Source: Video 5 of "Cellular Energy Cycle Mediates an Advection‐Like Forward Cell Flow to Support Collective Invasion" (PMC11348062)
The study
The authors embed spheroids of cancer cells in 3D collagen gels, where the cells invade as multicellular strands, and ask how cell cycle stage and cellular energy relate to cell movement within the strands.

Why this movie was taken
It compares two kinds of MDA-MB-231 human breast cancer cells mixed 1:1 in one spheroid. One kind received external mitochondria isolated from breast cancer-associated fibroblasts, a treatment the authors use to raise cellular energy; the other is the control. Magenta: control cells (CellTracker Orange CMRA). Green: cells with external mitochondria (CellTracker Green CMFDA). Blue: nuclei (Hoechst 33342). Overlapping colours mix, for example to cyan or white. The grey background appears to be a transmitted-light image. Confocal time-lapse, single panel; stacks are generally shown as maximum projections. The printed clock runs from 0 to 840 min over 43 frames, about 20 min apart. Scale bar 50 µm.

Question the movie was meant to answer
How do cells with and without external mitochondria move along the invading strands relative to the strand tips, and do the two kinds differ?

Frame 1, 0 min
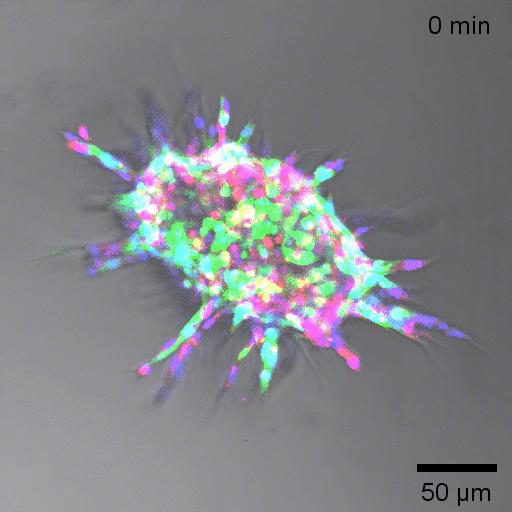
The spheroid has already begun invading when the clock starts. Roughly a dozen multicellular strands radiate from a core about 170 µm long, the longest reaching some 60–70 µm into the collagen. MDA-MB-231 cells are mesenchymal-like and weakly adherent to one another. In such gels, a leading cell generally pulls on fibres with actomyosin force and opens a path, partly by proteolysis, which followers then use. That work costs ATP, so a leader may tire and be overtaken. In earlier work, mitochondria isolated from these fibroblasts and put into MDA-MB-231 cells were sufficient to increase their migration in 3D (PMC10400000). The experiment tests whether such cells move differently toward or away from the tip than controls sharing the same strand. CMRA and CMFDA fill whole cells and so report identity; neither shows the mitochondria or measures ATP.

Both kinds are intermixed in the core and have entered the strands, so neither is excluded from invasion. Tip positions are also mixed: CMRA-labelled controls sit at the ends of several strands, in one case ahead of an elongated CMFDA-labelled cell, while a recipient cell appears to lead a neighbouring strand. Fine, tapering processes extend beyond some tips, probably protrusions gripping the matrix. Hoechst is stronger at the rim and in strands than in the core, probably from limited dye penetration. One frame cannot show who is advancing.

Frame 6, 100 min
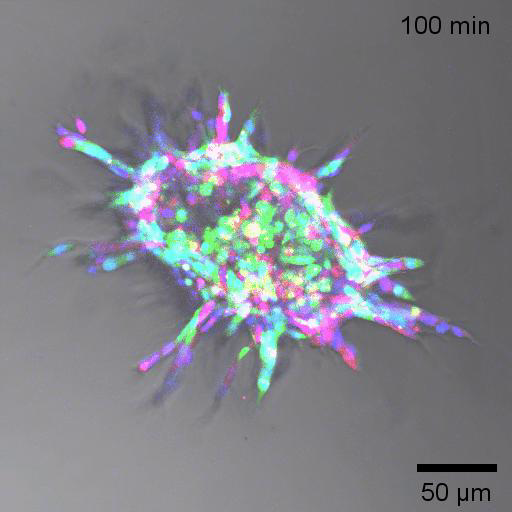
The strands lengthen only modestly while the cells inside them rearrange, so leadership changes faster than the tips advance. On the side facing the longest strand, a control cell held the tip of a neighbouring strand. By about 80 min a CMFDA-labelled recipient occupies that tip, with CMRA signal behind it, probably because the recipient slid past using the path already opened. A recipient also appears at the end of the strand just beside it.

At the opposite pole, a thin recipient process gains a nucleated cell body between about 40 and 100 min, suggesting that the cell pulled its nucleus outward after anchoring ahead, although entry into the imaged depth is possible.

The pattern is not uniform. In one long strand the recipient shortens toward the core while a control keeps the tip, and in the topmost strand a control stretches forward beside a recipient. These exchanges fit unequal motility, but too few are visible to credit the added mitochondria.

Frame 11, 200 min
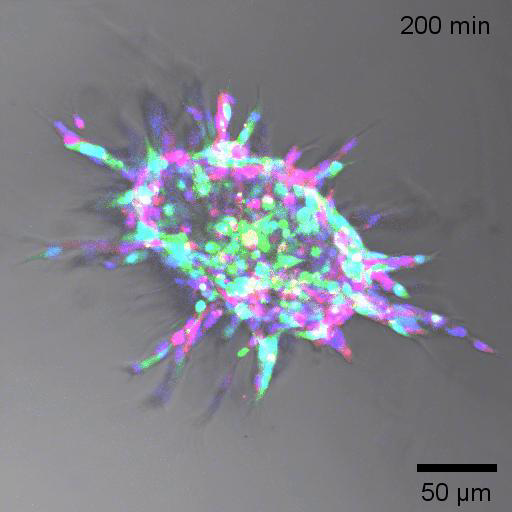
The strands keep exchanging cells, and controls can drive invasion as well as follow. The longest strand advances about 17 µm, steadily, with a CMRA-labelled control at its narrow tip and nuclei spread out behind it, so a leader without added mitochondria can sustain matrix penetration.

The strand on the core's lower flank turns over most. A recipient moves from its middle to just behind the tip, while a control comes out from the base into the middle by about 140–160 min. Another CMFDA-labelled body draws back to the base and rounds up there. Followers probably reuse the opened track, and cells travel in both directions along it. At the pole opposite the longest strand, a recipient holds the outermost position while a second one, in a side branch, slides back toward the core.

Elsewhere, recipients keep the tips of two short strands beside the longest one, with controls close behind, while the topmost strand stalls under a control. Recipient outward movement is therefore common but not exclusive, and ATP depletion in stalled leaders remains a guess.

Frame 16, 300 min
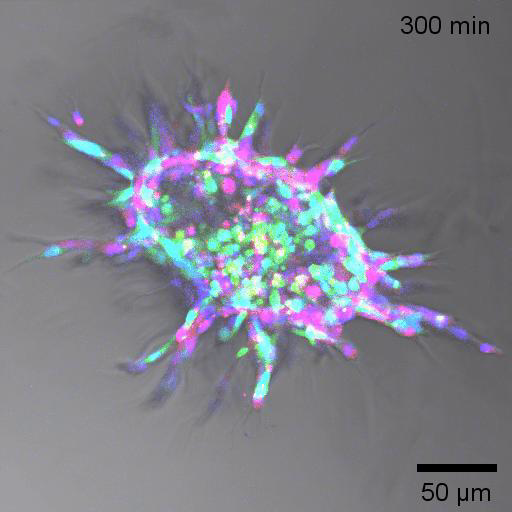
Tip leadership now shifts toward controls in two strands, which argues against a one-way advance of recipients. On the core's underside, a CMRA-labelled control lying alongside the leading recipient reaches the tip by about 240 min and stays there, with the recipient's nucleated body just behind it, rounded up for a time. In one short strand beside the longest one, a control's body also replaces the recipient's at the end, although a faint CMFDA-labelled process lingers there; in its neighbour the recipient remains outermost but shortens toward the core. The opened tracks are probably wide enough for cells to slide past each other, whatever their treatment.

Matrix penetration itself is slow. The longest strand gains only about 3 µm under its control leader, down from the previous interval, perhaps from collagen resistance or fatigue. The topmost control, stalled before, now advances its bulky body and leaves a narrow neck behind.

At the base of the lower-flank strand, the rounded recipient elongates, and by 300 min a stretched recipient is entering the strand, though it may be a different cell.

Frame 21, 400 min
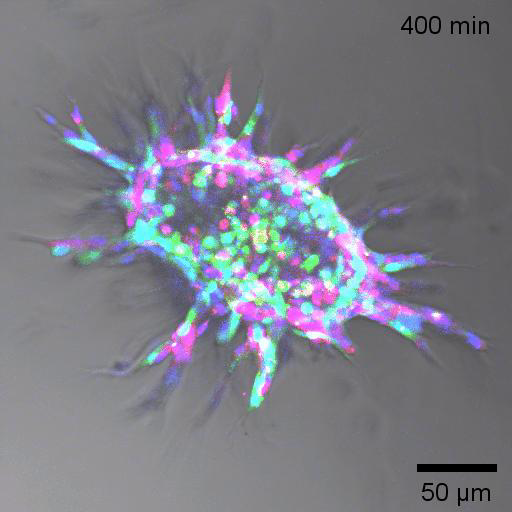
Cells within the strands move faster than the tips, and one tip exchange reverses. On the underside, the overtaken recipient regains the tip between 360 and 380 min, with the control now alongside and behind, so the control's lead was temporary. In the opposite-pole strand, a recipient leaves the base at about 340 min and travels some 25 µm outward by 400 min, nearing the outermost recipient as that one draws back slightly beside a control. A pre-opened track probably allows this speed.

In the lower-flank strand, the outermost nucleus narrows and slips about 12 µm outward past a rounded neighbour, probably squeezing along a path its own front had opened. The longest strand instead loses about 8 µm under its leader. Loss of adhesion or a falling energy supply could explain this; neither is measured. The topmost control extends a longer process while its body barely moves. In the shorter strand beside the longest one, a control takes the tip by 340 min as the recipient drops back.

In the far strand beyond the opposite-pole strand, a recipient stretches toward a previously separate control, forming a fork. A small CMFDA-labelled body beside the underside strand breaks into puncta from about 340 min, consistent with death of a cell or a shed fragment.

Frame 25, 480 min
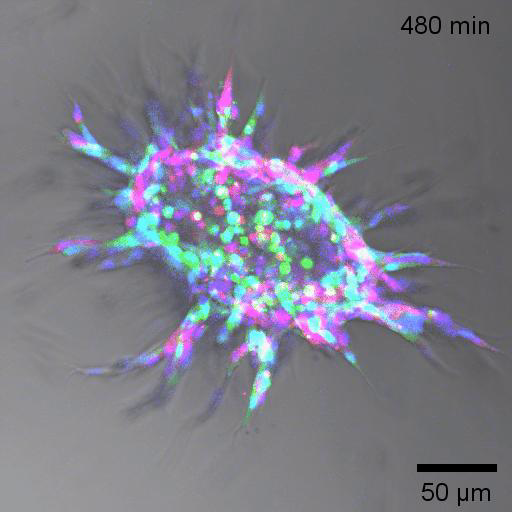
The largest advance is now in the lower-flank strand: its outermost cell, whose narrowed nucleus had slipped past a rounded neighbour, moves another 15 µm into the collagen, probably following its own anchored protrusion. Because that nucleus can be followed from inside the strand, it belongs to a migrating cell and has not simply entered the imaged depth; its dye is too faint to identify it yet. Behind it, a recipient stretches past controls while another enters.

Tip exchanges go both ways. In the short strand between the underside and longest strands, a recipient replaces the control at the tip from about 420 min. In the opposite-pole strand CMRA comes to lead, with the former tip recipient just behind; the recipient that had run outward loses its signal there by 440 min, having left or moved out of the imaged depth.

The longest strand's control leader re-extends its process by about 10 µm after 440 min, so its retraction was not permanent exhaustion, and the control leading the strand beside it also extends by about 10 µm. By contrast, the outermost cell in the fork's original branch withdraws nearly 20 µm, mostly after 440 min, presumably after losing matrix adhesion. The underside recipient keeps its tip and extends a new process.

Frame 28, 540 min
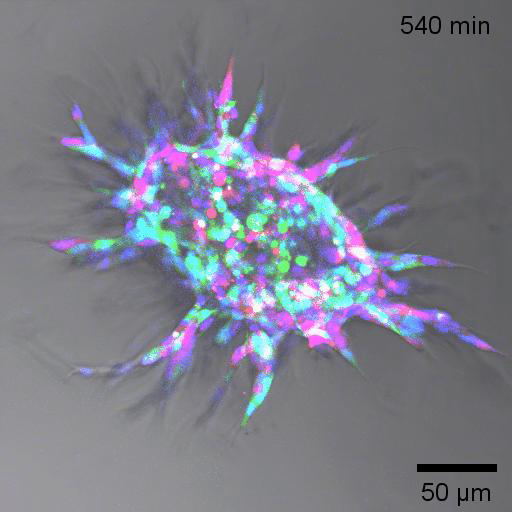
Recipients keep moving up the strands behind leaders that are often controls, so outward movement and leadership remain separable. In the opposite-pole strand, the control that recently took the tip elongates and keeps it. The displaced recipient stays behind, while CMFDA signal from the base shifts roughly 10 µm outward, probably as another recipient follows the opened track. In the lower-flank strand, an elongated recipient now occupies the outer branch, ahead of the bulky control near the branch point, while the far cell on the thin extension goes on outward with a second nucleus behind it.

The control leading the strand beside the longest one carries its nucleus about 6 µm outward, following the process it had extended. The topmost control advances by about 4 µm, becoming slimmer, as expected when a cell squeezes through collagen. In the fork, a control now fills the end of the original branch, with a recipient behind. The longest strand's tip holds its position.

Recipients are not uniformly persistent. The underside leader elongates only slightly, and at the neighbouring short tip the recipient's CMFDA signal dims as a control broadens behind it. Its thin process is still stretched into the collagen in transmitted light, so the dimming probably reflects depth and not lost grip.

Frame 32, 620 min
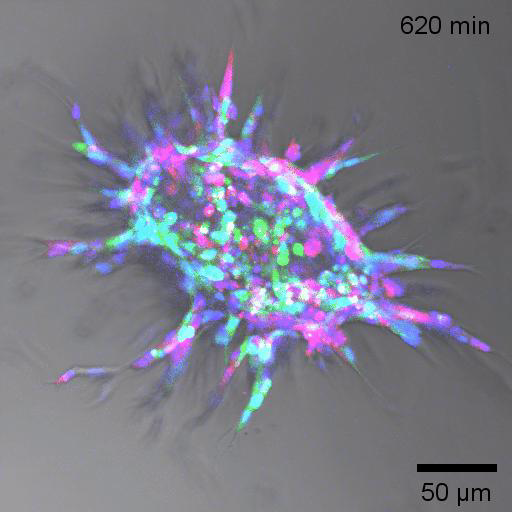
Invasion continues mainly as redistribution inside the strands, and the clearest matrix advance is by a control. In the lower-flank strand, the far cell on the thin extension moves another 12–15 µm outward and shows CMRA at its leading end from about 580 min, so outward travel does not require added mitochondria. The control leading the strand beside the longest one also keeps going, with its nucleus gaining about 6 µm, and the topmost control gains about 8 µm. On the core flank between that strand and the topmost one, a recipient extends its front by roughly 9 µm, so recipients penetrate too.

Behind the far control, a recipient elongates in from the base and then rounds up mid-strand by 600–620 min, probably loosening its grip after a fast step. In the opposite-pole strand, the control keeps the tip with a recipient close behind, while another recipient stretches in from the base.

At the fork, CMFDA replaces CMRA at the end of the original branch between 580 and 600 min as the CMRA signal shifts back toward the core, so the control probably withdrew past the recipient. The branch then shortens by about 10 µm, so gaining the tip did not bring penetration. The underside recipient gains roughly 4 µm, while the longest strand's leader draws back its process.

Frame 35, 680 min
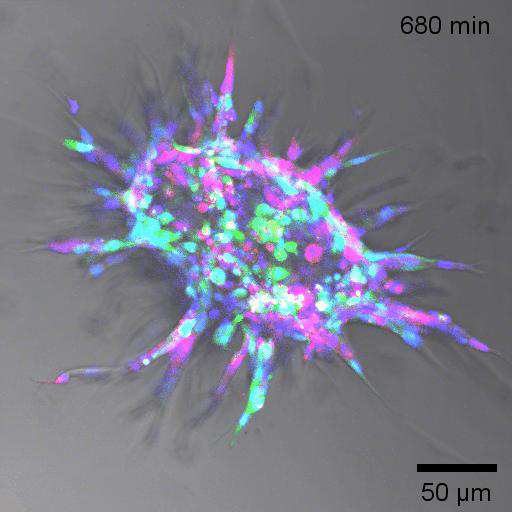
Recipients now do most of the advancing at the tips, while most control leaders slow. The underside leader extends about 8–10 µm, mainly as a thin process, with a second nucleated recipient close behind. On the core flank nearest the topmost strand, a recipient already ahead of its control neighbour brings its nucleus about 5 µm forward while its front stays in place, probably hauling its body toward an anchored protrusion. At the short tip where a recipient had dimmed, its nucleated body moves about 6 µm outward and tapers into the collagen, with control signal elongating behind. The fork's recipient also regains about 5 µm.

In the opposite-pole strand, the recipient stretching from the base brings its nucleus into the strand, probably by actomyosin pulling once its front was anchored, yet the control keeps the tip.

The longest and topmost control leaders barely move, and the outlying control on the lower flank advances only a few micrometres. The control leading the strand beside the longest one is the exception, moving steadily outward by about 4 µm. This interval favours recipients, as greater energy supply would predict, but ATP is unmeasured and earlier intervals were mixed.

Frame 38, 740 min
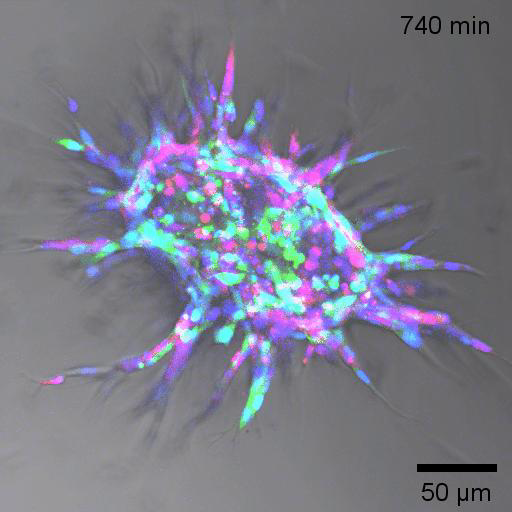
The underside recipient gives up most of its recent gain, so an advance by a mitochondria-treated cell need not last. Its narrow tip withdraws about 10 µm, mostly by 700 min, and the body thickens, probably because its front lost grip while rear contractility pulled it in.

Other recipients persist: the one ahead of a control on the flank nearest the topmost strand gains another 4–5 µm, the short-strand leader's nucleus moves outward by about 6 µm, and the fork's recipient stretches slightly forward. Controls also advance by about 4–5 µm at the opposite-pole tip, at the outlying lower-flank tip and beside the longest strand, while the longest and topmost leaders nearly hold.

Followers differ too. In the opposite-pole strand, the recipient that brought its nucleus in from the base stays there, edging only about 2 µm outward beside a control. On the lower flank, an elongated recipient, in place since about 640 min, holds mid-strand ahead of the rounded one, which stays near the branch point, so they are probably two cells. In the core, rounded recipients become spindle-shaped, probably regaining traction. Last interval's recipient advantage is therefore weaker now.

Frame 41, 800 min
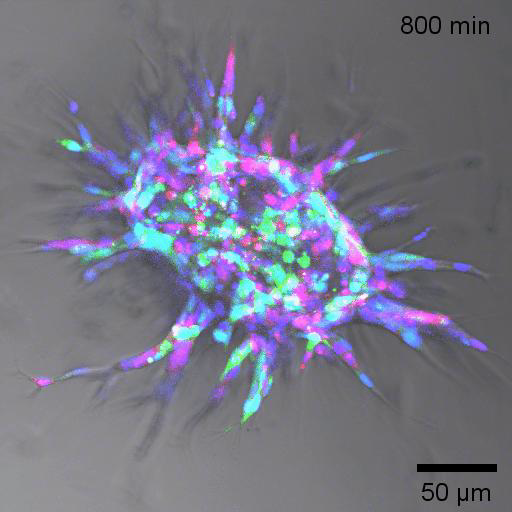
Recipients push into strands from behind while controls make some of the clearest gains at the tips, so following and leading stay separate. In the strand beside the underside one, an elongated CMFDA-labelled recipient comes in from the base, with CMRA signal now farther out ahead of it. In the opposite-pole strand, the recipient that entered earlier slides about 6 µm farther outward alongside the controls, but a control keeps the tip.

The outlying lower-flank control advances about 8 µm and becomes compact, with fine processes ahead, probably pulling its body toward anchored protrusions. The cell following it on the thin extension now shows faint CMFDA at its front, so it may be a recipient in the control's track. The control leading the strand beside the longest one moves another 6 µm. On the flank nearest the topmost strand, the trailing control moves forward by about 7 µm and narrows while the recipient ahead holds its place, so the recipient's lead shrinks.

The short-strand recipient gains a few micrometres; the underside and topmost leaders largely hold. On a side branch of the strand beside the longest one, a nucleus travels roughly 9 µm outward, but its cell's identity is unclear. A consistent recipient advantage at the tips is still not evident.

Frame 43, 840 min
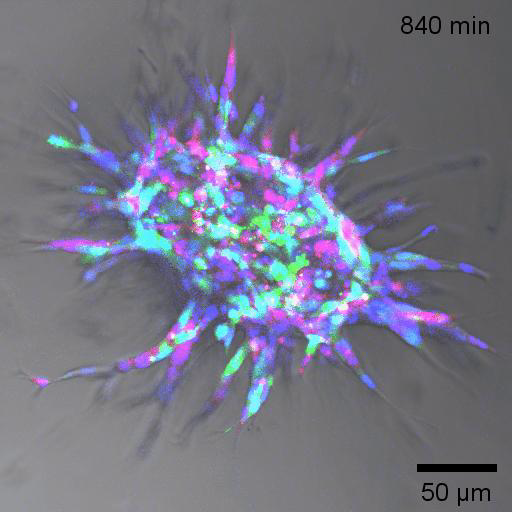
The spheroid ends the movie with both cell kinds still invading. In the fork, the recipient advances about 7 µm and its front broadens, probably as actomyosin pulls the body toward fresh adhesions. The topmost control leader gains about 5 µm behind a fine process and the control beside the longest strand about 3 µm, while the outlying lower-flank control holds after its recent gain.

The underside recipient instead loses ground. Its CMFDA-filled tip withdraws after 820 min and the body moves several micrometres back toward the core, leaving a CMRA-labelled, apparently nucleated control outermost. In the opposite-pole strand, the control keeps the tip as the recipient behind becomes more compact.

New recipients are still entering: on the lower flank an elongated one lines up at the base, and a rounded one at the core margin nearby extends a process outward.

By eye, recipients often move outward but do not hold the tips consistently. Tracking many cells would be needed to attribute a motility difference to the added mitochondria. In earlier spheroid work, transferred fibroblast mitochondria did increase 3D migration (PMC10400000), but ATP was not measured here.

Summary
MDA-MB-231 cells invade as strands whose members keep changing position. Leaders probably pull on collagen and open tracks, which followers reuse. At 0 min, strands already radiate from a mixed core, with both kinds of cell at the tips. Over the first 400 min cells pass one another and also retreat. In the opposite-pole strand a recipient leads at 300 min, another travels about 25 µm outward by 400 min but loses its signal there by 440 min, and a control holds the tip by 480 min and through 840 min.

Strands penetrate the matrix unevenly. The longest advances about 17 µm early, then its control leader gains almost nothing after 300 min. The outermost cell on the lower flank, clearly a control from about 580 min, goes farthest, roughly 60 µm from 300 to 840 min. The topmost control front, including its process, advances roughly 30 µm in that time, and the control beside the longest strand moves about 30 µm from 400 to 840 min. Recipients gain ground around 680 min, but the underside one later withdraws. At 840 min both kinds are still leading and still entering strands.

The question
The movie answers this partly. It clearly shows both kinds moving toward and away from the tips and exchanging places. Recipients often move outward: one takes a neighbouring tip by 100 min, one runs up the opposite-pole strand by 400 min, leaders on the flank nearest the topmost strand and in the short strand advance about 20 µm after 400 min, and a recipient leads the fork at 680 and 840 min. Controls do the same, replacing a recipient in the opposite-pole strand (300 versus 540 min) and making the three longest advances. Controls lead about six of the nine strands followed here at 0 min and again at 840 min, so leadership shows no net shift to recipients. I cannot see a consistent difference by eye. In earlier work, transferred fibroblast mitochondria increased 3D migration of these cells (PMC10400000). One spheroid, without tracks of every cell or an ATP measurement, cannot exclude a modest average advantage for recipients.

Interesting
1. The outlying control moves away from the bulk of its strand along a thin extension containing another nucleus (540–840 min). The follower shows faint CMFDA at its front from about 780 min, so it may be a recipient. The leader may be shifting from collective toward single-cell invasion, or towing the follower. The separation is clear; its cause is not. Membrane and E-cadherin or N-cadherin labels, with laser cutting of the link, would test this.

2. The longest strand stalls after 300 min while the strand right beside it, also led by a control, advances steadily from 400 min. Local collagen resistance could limit a leader as much as its energy supply; confidence is low. Fibre imaging and traction mapping with an ATP sensor such as PercevalHR (ATP:ADP ratio) would separate these.

3. Broad CMFDA-filled patches in the core give way to discrete rounded bodies by 300 min, yet the CMFDA-labelled share of the core hardly changes by then (about 45% to 43%) while Hoechst there more than doubles. Slow Hoechst entry, making nuclei stand out, could explain much of the change; loosening, division or death of core cells remain possible. Pre-staining the nuclei, with caspase-3/7 and mitosis reporters, would distinguish these.

